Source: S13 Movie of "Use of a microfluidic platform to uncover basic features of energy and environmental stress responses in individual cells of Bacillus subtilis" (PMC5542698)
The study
The authors grow B. subtilis in narrow side channels of a microfluidic device under constant medium flow, add a stressor to the flow, and follow single-cell lineages for many generations to study activation of the general stress sigma factor σB. Environmental stress is sensed by stressosomes, which contain RsbR proteins; there are four such paralogs (RsbRA, RB, RC, RD).

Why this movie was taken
It shows strain MTC1763, in which RsbRB is the only one of the four left (rsbRA, rsbRC, rsbRD and the blue-light sensor ytvA deleted; cells immotile), before and during 2% ethanol. The grey-scale images are the GFP channel, showing mNeonGreen made from the σB-responsive rsbV promoter (brighter means more reporter). Representative lineages are in vertical channels, with mother cells toward the bottom and the feeding/waste channel toward the top. One image every 10 min; clock in hours:minutes, 00:00 to 25:40. The "2% ethanol" label appears when ethanol is introduced. No scale bar; about 37°C.

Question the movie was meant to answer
Does reporter brightness in RsbRB-only cells change after ethanol is added, and if so when, how much, for how long, and how similarly from cell to cell?

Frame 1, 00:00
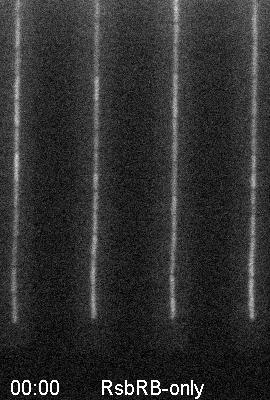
Each channel holds a single-file B. subtilis lineage: the mother cell sits at the closed end, and its descendants grow and divide toward the feeding channel, where flow carries the excess cells away. From other work, unstressed stressosomes, built of RsbR-family proteins and RsbS, hold the kinase RsbT captive, while the anti-sigma factor RsbW binds σB. Stress frees RsbT to activate the phosphatase RsbU. RsbU dephosphorylates RsbV, which then pulls RsbW off σB. Because σB drives its own operon, the rsbV promoter fused to mNeonGreen reports this output. The reporter lags σB activity by synthesis and maturation, and as a probably stable protein it fades mainly through dilution by growth. Here RsbRB is the only RsbR paralog left, so the ethanol step will test what response RsbRB stressosomes alone can support.

At 00:00, before ethanol, the cells are in a low, near-uniform reporter state. All four lineages are dim but visible as unbroken files, with only modest brightness differences along them and no cell standing out as strongly activated. RsbRB alone therefore appears sufficient to keep σB largely restrained, though this frame cannot separate weak basal promoter activity from autofluorescence. Small cell-to-cell differences may reflect noise in basal expression. Growth cannot be judged from one frame.

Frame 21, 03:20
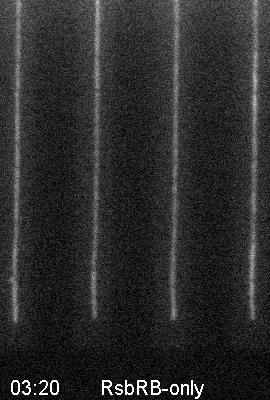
The RsbRB-only cells hold σB near its resting level throughout this interval, still without ethanol. All four files remain dim and unbroken from mother cell to exit, averaging perhaps a tenth dimmer at the end than at the start, and no lineage switches into a sustained bright state. Brief exceptions occur. The third lineage is slightly brighter between 01:10 and 01:40, little above the baseline variation. A clearer stretch in the second lineage intensifies from 01:50 to 02:10 as it is carried outward, reaching about twice its file's usual level before it leaves. RsbRB stressosomes therefore probably let a cell release some RsbT spontaneously now and then, with the reporter exported along with the descendants.

Features along the files move about 1.35-fold farther from the closed end every 10 minutes, a doubling time near 23 minutes. The 3 h 20 min thus spans eight or nine generations, enough to dilute a stable reporter several hundredfold. The remaining faint glow is probably renewed by weak basal expression, autofluorescence, or both. This strengthens the earlier inference that RsbRB stressosomes alone can keep most RsbT captive, and gives a nearly steady baseline for judging the ethanol response.

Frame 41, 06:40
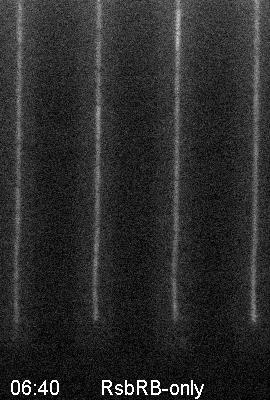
The RsbRB-only cells remain in their resting state, with σB still largely restrained and no ethanol yet added. All four lineages end this interval about as dim as they began it, if anything a tenth dimmer, so more than six hours of flow have brought neither a progressive rise nor a lasting activation. Growth is steady, with a doubling time near 24 minutes.

Slightly brighter stretches do appear, in different lineages at different times: near the exit of the second and around the mother cell of the third at 03:50, and near the exit of the third at 06:30 to 06:40. Because each is confined to part of one file while its neighbours stay dim, a field-wide illumination change is unlikely. They are probably small, independent fluctuations in rsbV promoter activity, shared briefly by sister cells.

The third lineage's brighter mother-end stretch does not fade by dilution: at 04:00 it is still bright, and by 04:10 it has gone dark, leaving a faint remnant and then an empty closed end that the remaining cells refill by 04:30. The terminal cell or pair probably lysed. Cells can therefore be lost without ethanol, and this former mother cell's place is now held by a descendant.

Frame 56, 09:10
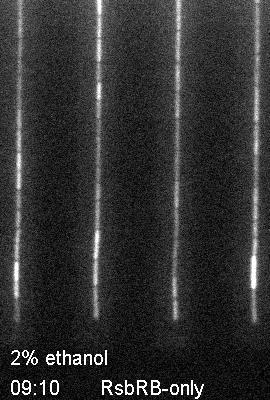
The RsbRB-only cells have begun to activate σB almost as soon as ethanol arrives. Its label first appears at 09:00, when reporter is already about a fifth above baseline; by 09:10 it averages about 1.5-fold, has risen in all four lineages, and has roughly doubled or more in the brightest cells, beyond the earlier fluctuations. RsbRB stressosomes can therefore probably transmit the stress by releasing RsbT and, through RsbU and RsbV, freeing σB. The response is uneven: strongly lit cells in the first, second and fourth files abut dimmer ones, while the third rises more modestly.

Growth is checked at the same time. Files that had stretched about 1.34-fold every 10 minutes (doubling near 24 minutes) manage about 1.2-fold to 09:00 and only about 1.1-fold to 09:10. This shared pause probably marks ethanol reaching the cells. Reduced dilution helps reporter accumulate, but the brightest cells must also be making more.

Some heterogeneity preceded ethanol. A bright stretch passed outward through the fourth lineage at 08:00–08:20, and the first lineage's mother end brightened from 08:00 to about twice its file's level, so spontaneous activation can exceed small fluctuations. At 09:10 that terminal cell has abruptly lost half its signal while its neighbours brighten, too fast for dilution; it is probably losing its contents.

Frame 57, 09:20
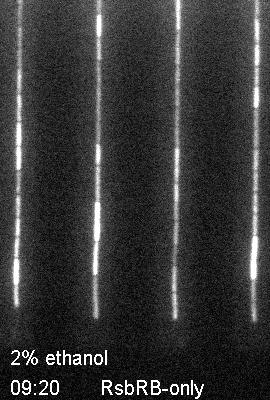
The RsbRB-only cells are still raising σB output, even though growth has resumed and is diluting it. Files stretch about 1.3-fold in 10 minutes, a doubling time near 28 minutes: a clear recovery from the near-pause up to 09:10, though not quite the 24-minute rate before ethanol. Reporter nevertheless climbs further in all four lineages, by about a third on average, so synthesis and maturation are outpacing dilution, although some rise may be maturation of protein already made.

New cells are also joining: a dim region midway along the second file now contains a bright cell, and faint cells toward the exit of the fourth have brightened. The third remains weakest. Onset therefore varies, probably with differences in RsbT release amplified by σB feedback.

In the first file, the terminal cell is gone and the file ends short of the closed end, while its brighter neighbours elongate. That cell was among the brightest in its file until 09:00, so its dimness at 09:10 was probably the start of lysis, with reporter leaking out, rather than weak σB activity. A similar loss in the third file preceded ethanol, so this one cannot be attributed to the stress.

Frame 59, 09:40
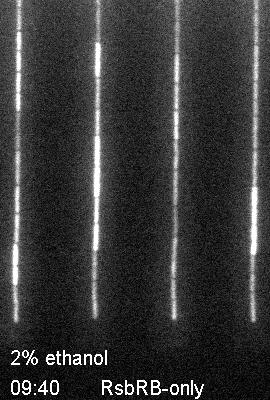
The most strongly responding RsbRB-only cells are sustaining σB output while they grow, whereas the response is no longer clearly spreading to their dim neighbours. Bright stretches in the second and fourth files moved about 1.6-fold farther from the closed end in 20 minutes (doubling time near 30 minutes), perhaps slightly slower than before. Without new fluorescent protein they should have fallen to about 63% of their earlier brightness. Instead they remain intense, and the upper activated cell in the second file brightens, so synthesis or maturation is still offsetting dilution, although display saturation hides the true peak.

Sharp bright–dim boundaries persist as cells elongate, suggesting that progeny inherit reporter and perhaps σB state. Mother-end cells in files two to four stay modest. Upper bright cells of the fourth file left through the exit, so its dimmer upper region reflects export rather than shutdown.

In the first file, the surviving cells settled into the vacated closed end, consistent with the earlier suspected lysis.

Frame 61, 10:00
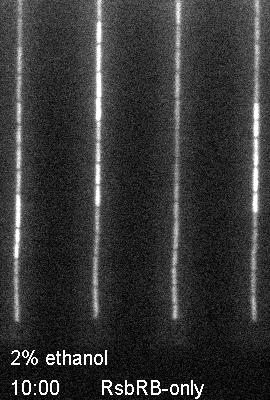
The strongly activated RsbRB-only cells appear to be passing their peak: growth is beginning to dilute reporter faster than it is replaced. Bright stretches in the first, second and fourth files moved about 1.6- to 1.7-fold farther from the closed end in 20 minutes, a doubling time near 28 minutes. Growth therefore continues without the further slowing the last note raised. With no new fluorescent protein, these cells should fall to about 60%. The lower activated cells of the second file do fade noticeably, while the fourth file's stay intense and probably still have some synthesis or maturation; saturation hides its exact course.

No new cells switch on, and mother-end cells stay modest in all four files more than an hour into ethanol, suggesting that σB release is subsiding or reached threshold in only some cells. Bright upper cells of the first and third files left through the exit, so much of the apparent dimming there is export. Bright–dim boundaries persist, as expected for reporter inherited by descendants.

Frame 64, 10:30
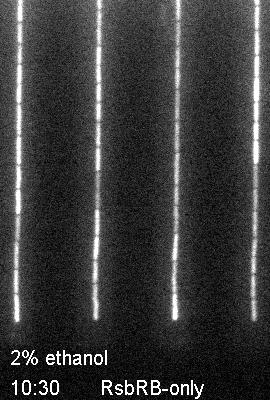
RsbRB-only cells raise σB output a second time, about an hour and a half into ethanol, and all four lineages take part. The terminal cells of the first and third files brighten clearly by 10:20 and stay bright, and a group near the mother end of the second joins them; the fourth file's mother-end cells rise only modestly. Between 10:00 and 10:30 average reporter rises by about a fifth, and the dimmest cells gain about a quarter. The background barely changes by 10:30, so a lighting change is unlikely. My 10:00 suggestion that the response was subsiding, or limited to one subset of cells, was therefore premature: RsbT is probably still being released while ethanol remains.

Growth has slowed in step. All four files stretch only about 1.18-fold per 10 minutes from 10:00 to 10:20, a doubling time near 42 minutes, and are recovering by 10:30. With steady synthesis, such a lapse might add 10–15% to the reporter, so part of the rise needs faster synthesis or maturation. Because the slowing and the rise are shared by separate lineages, a change in the common medium may have contributed, though nothing here shows its cause. Dim stretches between the new bright cells and the earlier responders show that individual cells still differ in how strongly they respond.

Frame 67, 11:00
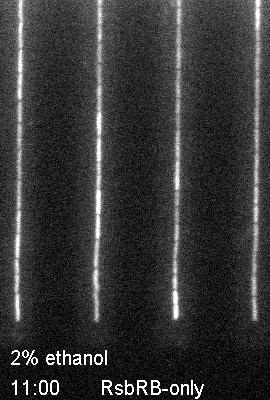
Growth and export are now clearing the early σB output faster than RsbRB-only cells renew it, although a few cells remain strongly active. The brightest block in the fourth file is pushed almost out of the channel, leaving descendants of its modestly responding mother end. The dimming there is therefore mostly lineage replacement. Descendants of the first file's early responders do fade as they move outward, so their synthesis has probably dropped below dilution, though slightly softer focus at 11:00 may contribute.

The later rise is diverging too. The third file's terminal cell elongates but stays intense, implying continued reporter production, whereas the terminal cell of the first weakens. The bright group in the second file moves outward, leaving dimmer cells behind. RsbT release or σB feedback probably persists for different times in different cells.

Growth has recovered: the files stretch about 2.1-fold in these 30 minutes, a doubling time near 28 minutes, so the slowdown to 10:20 was real but brief. In the fourth file one modest cell turns abruptly dim at 10:50, and its neighbours close the space by 11:00. It probably lysed.

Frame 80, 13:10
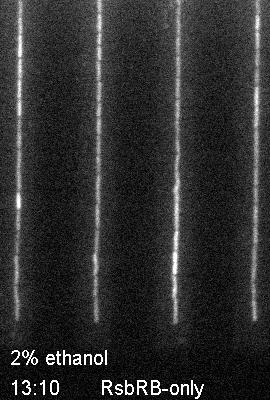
RsbRB-only cells are sustaining an asynchronous σB response more than four hours into ethanol. After two rises shared by all four lineages, at 09:10–09:40 and 10:10–10:40, activity now comes in scattered episodes, with fewer intensely lit cells than at either. Around 12:10 to 12:20 a fresh bright group appears midway along the first file and is carried outward. By 13:10 a single cell is bright in a region that was dim twenty minutes before. The fourth file's brighter stretches also come from formerly modest cells, while the second settles to a more even, moderate level. The common start has thus given way to activations that each lineage makes on its own.

The descendants of the third file's bright terminal cell expanded about fourfold from 11:00 to 12:00, a doubling time near 30 minutes. Dilution alone would have left a quarter of their reporter, yet they kept most of their brightness; by 12:50 the mother end had weakened. Over the whole interval, reporter present at 11:00 would fall roughly twentyfold, so most of the signal now is new synthesis. RsbRB stressosomes probably keep releasing some RsbT, with noise and σB feedback producing intermittent pulses.

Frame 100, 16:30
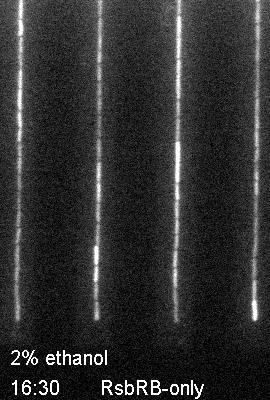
RsbRB-only cells are still firing σB in brief, unsynchronised pulses seven and a half hours into ethanol, with no sign of shutting the response off. The third file shows this best. A bright group there intensifies at 13:20–13:30 with its cells in single file. At 13:40–13:50 two stretches lie side by side, probably because the crowded file buckled, so overlap inflates the brightness then. By 14:10 single file is restored, and by about 14:50 the file is evenly modest as those cells are diluted and exported. A cell midway along it then becomes intense from about 15:30. At 16:30 its brightest cells descend from cells that were only modest half an hour before. The fourth file's mother cell, never intensely lit before, also switches on within those thirty minutes, so earlier weak response did not mark a permanently unresponsive lineage.

Growth remains fast: bright cells in the first file (14:50–15:20) and second (16:00–16:30) move about 1.9-fold farther from the closed end in 30 minutes, a doubling time near 32 minutes. About six doublings have diluted the 13:10 reporter more than 60-fold, so the signal must be continually renewed, probably by sustained RsbT release that noise and σB feedback turn into pulses.

In the fourth file one cell vanishes at 14:00, leaving a gap closed by 14:10; it probably lysed.

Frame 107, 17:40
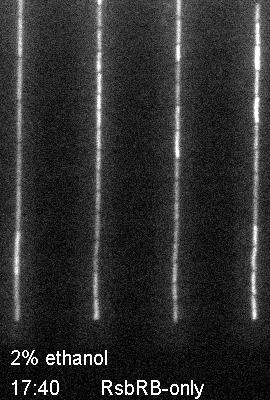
RsbRB-only cells continue to pulse σB nine hours into ethanol, with pulses ending and starting independently. The fourth file's newly activated mother cell becomes a block of descendants about 4.7-fold longer by 17:40 (doubling time about 31 minutes). They fade from saturated but stay above the dim cells beyond them. Dilution alone would leave about a fifth of their reporter, so synthesis has probably weakened without stopping, though saturation hides the true fall. The second file's bright pair fades over the half hour to 17:00 and merges into a moderate stretch, suggesting its pulse has ended.

Meanwhile, modest cells further up the fourth file become intense by 17:20, followed by a second group at 17:30. Both lie well beyond the mother cell's progeny, so they did not inherit that pulse. Cells near the first file's closed end, dim at 17:00, also brighten. Neighbours sharing the same medium differ, so noise in RsbT release and σB feedback, rather than ethanol supply, probably sets the timing.

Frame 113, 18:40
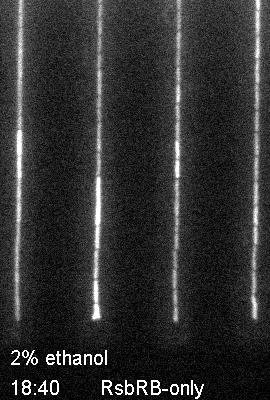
Nearly ten hours into ethanol, RsbRB-only cells are still starting new σB pulses, and these arise separately even within one lineage. In the second file, the mother cell climbs from modest to intense between 17:50 and 18:10 and stays bright, though the terminal cell begins to splay sideways from about 18:10, so overlap probably adds to the later signal. A block farther out is still modest at 18:20 but intense by 18:40, too far out to descend from the bright mother cell. New bright cells also appear in the first and third files around 18:10 and lengthen without losing intensity.

The fourth file's earlier mother-cell progeny brighten again on their way to the exit by 18:20. Synthesis that had weakened can therefore resurge, so the 17:40 fade was not the end of that episode. Its mother cell may also be re-firing at 18:40.

Bright boundaries in the first and third files double their distance from the closed end in about 30 minutes, so growth shows no further slowing. Four-fold dilution over the hour means these pulses need fresh reporter, probably from intermittent RsbT release amplified by σB feedback.

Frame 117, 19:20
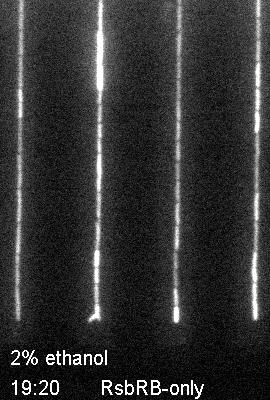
More than ten hours into ethanol, RsbRB-only cells still start strong σB pulses, and close relatives respond unequally. In the second file, the inner part of the bright block becomes far more intense from 18:50, while adjoining bright cells nearer the exit lag behind. This inner group lengthens about 1.6-fold between 19:00 and 19:20 without fading, so synthesis or maturation at least matches dilution; saturation hides the peak. Once one branch receives more free σB, feedback probably widens the difference.

The third file's mother cell climbs from dim to intense by 19:20, and the fourth's bright mother cell yields a block almost three times longer that stays bright, confirming the suspected re-firing. A single cell lights up more weakly in the first file, whose mother end stays dim.

Boundaries still double their distance in about 30 minutes, so strong activation has not visibly slowed growth. The second file's terminal cell now juts sideways, probably from crowding at the closed end.

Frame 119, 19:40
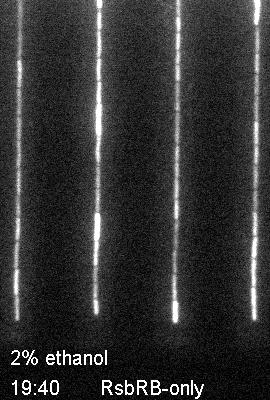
RsbRB-only cells keep replacing exported σB pulses with new ones. The second file's intense block is almost completely swept out, but a moderately bright cell midway along, previously separated from it by dimmer cells, becomes intense by 19:40. Cells nearer the closed end also intensify while being carried outward. In the first file, descendants just above the mother cell brighten within 20 minutes, so its quiet mother end was not unresponsive; the terminal cell itself stays more modest. The third file's mother cell lengthens yet remains intense, so synthesis or maturation is offsetting dilution.

Boundaries in the fourth file move about 1.6-fold farther from the closed end, a doubling time near 30 minutes, so growth remains fast beside strong activation.

The second file's sideways terminal cell is gone by 19:30, and the remaining file ends slightly short of its old position. It may have lysed or been displaced. The odd posture I attributed to crowding could therefore have been early damage, but ethanol or σB activity cannot be blamed from one loss.

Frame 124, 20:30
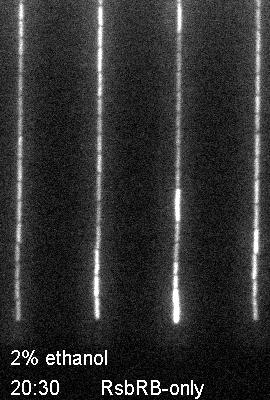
RsbRB-only cells are still ending and starting σB pulses separately, nearly twelve hours into ethanol. In the second file, the intense midway cell becomes a stretch of moderate cells by 20:20. Its boundary moved about 2.5-fold farther from the closed end in 40 minutes (doubling time near 31 minutes), so dilution alone would leave 40%. Synthesis has probably fallen sharply, though saturation hides the true loss. Progeny of the bright groups near the closed ends of the first and fourth files mostly fade too, with one brighter cell in the fourth.

New pulses offset this. The second file's mother end brightens and has settled back to the channel end, supporting loss of the former terminal cell. In the third, a modest cell becomes intense between 20:00 and 20:20. Traced back, it lay just beyond the bright mother cell, so it did not inherit that pulse. The mother cell's own progeny diverge: inner cells stay intense while outer ones fade, probably through unequal σB feedback after division.

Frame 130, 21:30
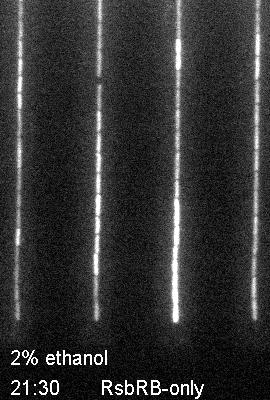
RsbRB-only cells show one long σB episode alongside brief ones, nearly thirteen hours into ethanol. The third file's intense mother-end block lengthens about 3.7-fold in the hour (doubling time near 32 minutes). Dilution alone would leave about a quarter of its reporter, yet it stays saturated, so synthesis has continued across divisions. This lineage has been active since before 19:20, so "brief" does not fit every pulse; feedback may be helping progeny inherit the active state.

The same file's separate intense cell divides by 20:40, and its descendants fade between 20:50 and 21:00. Just inside them, a modest cell switches on by 21:10 and stays intense as it elongates.

In the first file, a cell fires between 20:40 and 21:00, then its progeny fade outward; another lights up more weakly by 21:30. The second file's mother cell dims from 21:10 while its outward descendants stay brighter. Because neighbours share the medium, unequal RsbT release or σB feedback, rather than ethanol supply, probably sets pulse duration as well as timing.

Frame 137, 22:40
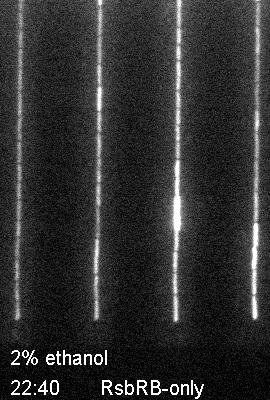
The third file's long σB episode breaks up after nearly three hours, so RsbRB-only progeny can inherit activity but do not keep it indefinitely. Its mother-end block stays intense while its boundary moves about 1.9-fold outward by 22:00. The mother cell and most of the progeny then fade to moderate, as expected if synthesis drops below dilution. One descendant does the opposite: from 22:20 it becomes perhaps the brightest cell yet. It lengthens about 1.4-fold in 20 minutes while still intensifying, so it is making much new reporter. Noise in RsbT release, amplified by σB feedback, could split such close relatives.

The fourth file's mother end fires as the third's declines, rising from modest after 21:50 to intense by 22:20 and staying bright as it grows. The second's rises more weakly by 22:40. The first file's isolated pulse fades by 22:00 and its descendants are exported, leaving an evenly dim lineage under the same ethanol. Doubling times remain roughly 32–35 minutes.

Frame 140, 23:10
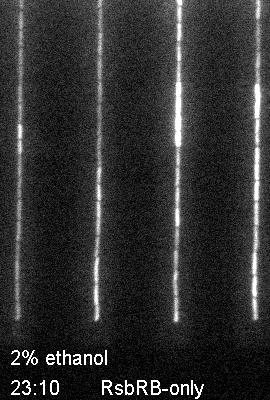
RsbRB-only cells are again starting σB pulses as others decline, over fourteen hours into ethanol. In the fourth file, the cell just beyond the bright mother-end block, modest at 22:40, rises from 22:50 and is intense by 23:10. A dimmer cell separates it from the block, so it activated separately rather than inheriting that pulse. The block itself expands about 1.8-fold outward and loses some intensity, so its synthesis has probably weakened without stopping.

The third file's exceptionally bright cell lengthens about 1.8-fold and becomes a group still intense throughout. Dilution alone would leave roughly half its reporter; its weaker surrounding glow suggests that it is past its peak, although saturation hides how far.

The first file's evenly dim lineage was not refractory: one cell midway along it lights up from 23:00. In the second, cells near the mother end brighten while the earlier bright stretch is exported. Doubling times of about 32–36 minutes show near-steady growth, so noise in RsbT release and σB feedback remain likelier sources of these differences.

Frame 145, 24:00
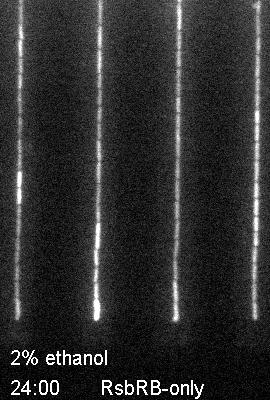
RsbRB-only cells still start σB pulses fifteen hours into ethanol, while export and dilution clear older ones. The third file's exceptionally bright group leaves by 23:40. It is still saturated, but the glow around it has weakened further by 23:20, so its synthesis had probably dropped below dilution before export removed it. The fourth's block fades to moderate, as expected if synthesis has dropped below dilution there too.

New activity arises elsewhere. In the first file, one cell brightens modestly from 23:20 and its progeny fade, whereas another, nearer the mother end, becomes intense after 23:30. Its inner boundary moves 1.9-fold outward by 24:00 (doubling time about 32 minutes) with little net fading, so it is making new reporter. The second file's mother cell climbs to intense by 23:50, and the third's mother end begins rising more weakly.

In the fourth file, the outermost cell of the bright block goes almost dark between 23:10 and 23:20, and its neighbours close the gap by 23:30. Another cell near that file's exit dims as abruptly at 23:50. Dilution is too slow for this, so both probably lysed. Because cells in these files were also lost before ethanol and while dim, σB activity cannot be blamed.

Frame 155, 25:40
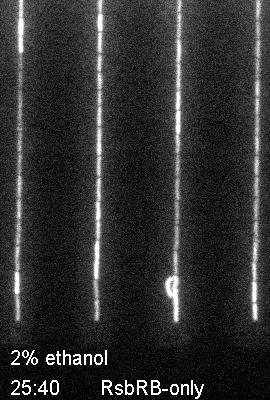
Nearly seventeen hours into ethanol, RsbRB-only cells still start and end σB pulses independently, so the movie closes with no sign of shutdown. The fourth file's mother end, dim at 24:30, lights up by 24:50, and its progeny stay bright. In the first, one descendant intensifies on its way to the exit, while another near the mother end fires after 25:20.

The second file's mother-end block expands almost threefold from 24:00 to 24:50 and dims by only about 30%, whereas dilution alone would leave a third, so it is still making reporter but not quite keeping pace. The mother end then fades by 25:40 while descendants just beyond stay intense, again showing unequal σB activity after division.

In the third file, a cell near the mother end bends sideways by 24:40 and grows into a loop, probably buckling against the crowded file. Overlap inflates the loop's brightness, but the straight cells below are also bright, suggesting active σB. Its continued growth shows that bending need not mean damage, so my 19:40 reading of the second file's sideways cell was too strong.

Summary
RsbRB-only stressosomes restrain σB in unstressed cells: all four lineages stay dim until ethanol, apart from small fluctuations and three brightenings to about twice the local level (second file 02:00–02:10, fourth 08:00–08:20, first file's mother end from 08:00). From other work, stress frees RsbT, which activates RsbU; RsbU dephosphorylates RsbV, which draws RsbW off σB. σB then drives its own operon and the rsbV reporter (PMC10431680).

The ethanol label appears at 09:00. Growth almost pauses to 09:10, and reporter rises in all four lineages, unevenly, to a first maximum around 09:30–09:40. A second shared rise peaks near 10:30, following a brief growth slowdown of unknown cause. From about 11:00 to 25:40 each lineage shows scattered pulses, some fading within an hour and one lasting nearly three. Cells double in about 24 minutes before ethanol and 28–32 after the pause, so the persisting signal requires repeated synthesis. Continued RsbT release, made uneven by noise and σB feedback, probably explains this.

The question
Largely answered. Brightness changes with ethanol: it is slightly up at 09:00 and clearly up by 09:10. Averaged over all cells it reaches at least 2.2 times baseline at 10:30, then stays about 1.5–2 times baseline to the end. The brightest cells exceed three times baseline; all these values are minimums because the display saturates. It never returns to the even early baseline, as 16:30, 20:30 and 25:40 show. Cells respond dissimilarly: the onset and the 10:30 rise are shared, but later peaks are not, and bright and dim neighbours share a file.

The study's companion movies sharpen this. Wild-type cells also pause growth, peak together about half an hour later, then return to roughly their starting level within about an hour and a half of that peak. RsbRC-only cells, like these, stay active and uneven. Cells without RsbU show no bright cells, only a weak, slow, even rise, so RsbU is needed for the strong response, and part of the raised floor here may not be σB. A later study likewise reports a sustained RsbRB-only response to ethanol made of random, repeated single-cell peaks (PMC9765535). Four lineages cannot give pulse frequencies.

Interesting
1. Activity is inherited, then lost unequally. The third file's block stays intense across divisions (about 19:20–22:00), then one descendant intensifies as its relatives fade. Feedback may give short-lived memory. The divergence is clear; the mechanism is a guess. Test: compare sister-cell promoter activity, corrected for growth, with σB feedback intact or removed.

2. Three brightenings precede ethanol. RsbRB stressosomes may occasionally release RsbT spontaneously. Moderate confidence, as events are few. Test: long unstressed recordings, with and without rsbT or rsbU.

3. Strongly active cells keep growing, while doubling time lengthens from 24 minutes to about 32 by the end. Ethanol, rather than σB, may impose the main growth cost. The slowing is clear, as it appears in all four files; its cause is not, since hours in the device could also slow growth. Test: measure single-cell elongation in ΔsigB and RsbRB-only cells, with a constitutive marker and a mock medium switch.

4. Single cells vanish abruptly: in the third file at 04:10, before ethanol, then in the first at 09:20 and the fourth at 10:50, 14:00 and 23:20. They probably lysed. Both dim and bright cells are lost, so σB activity need not be responsible. Test: count losses per generation with and without ethanol, in wild-type and ΔsigB cells.

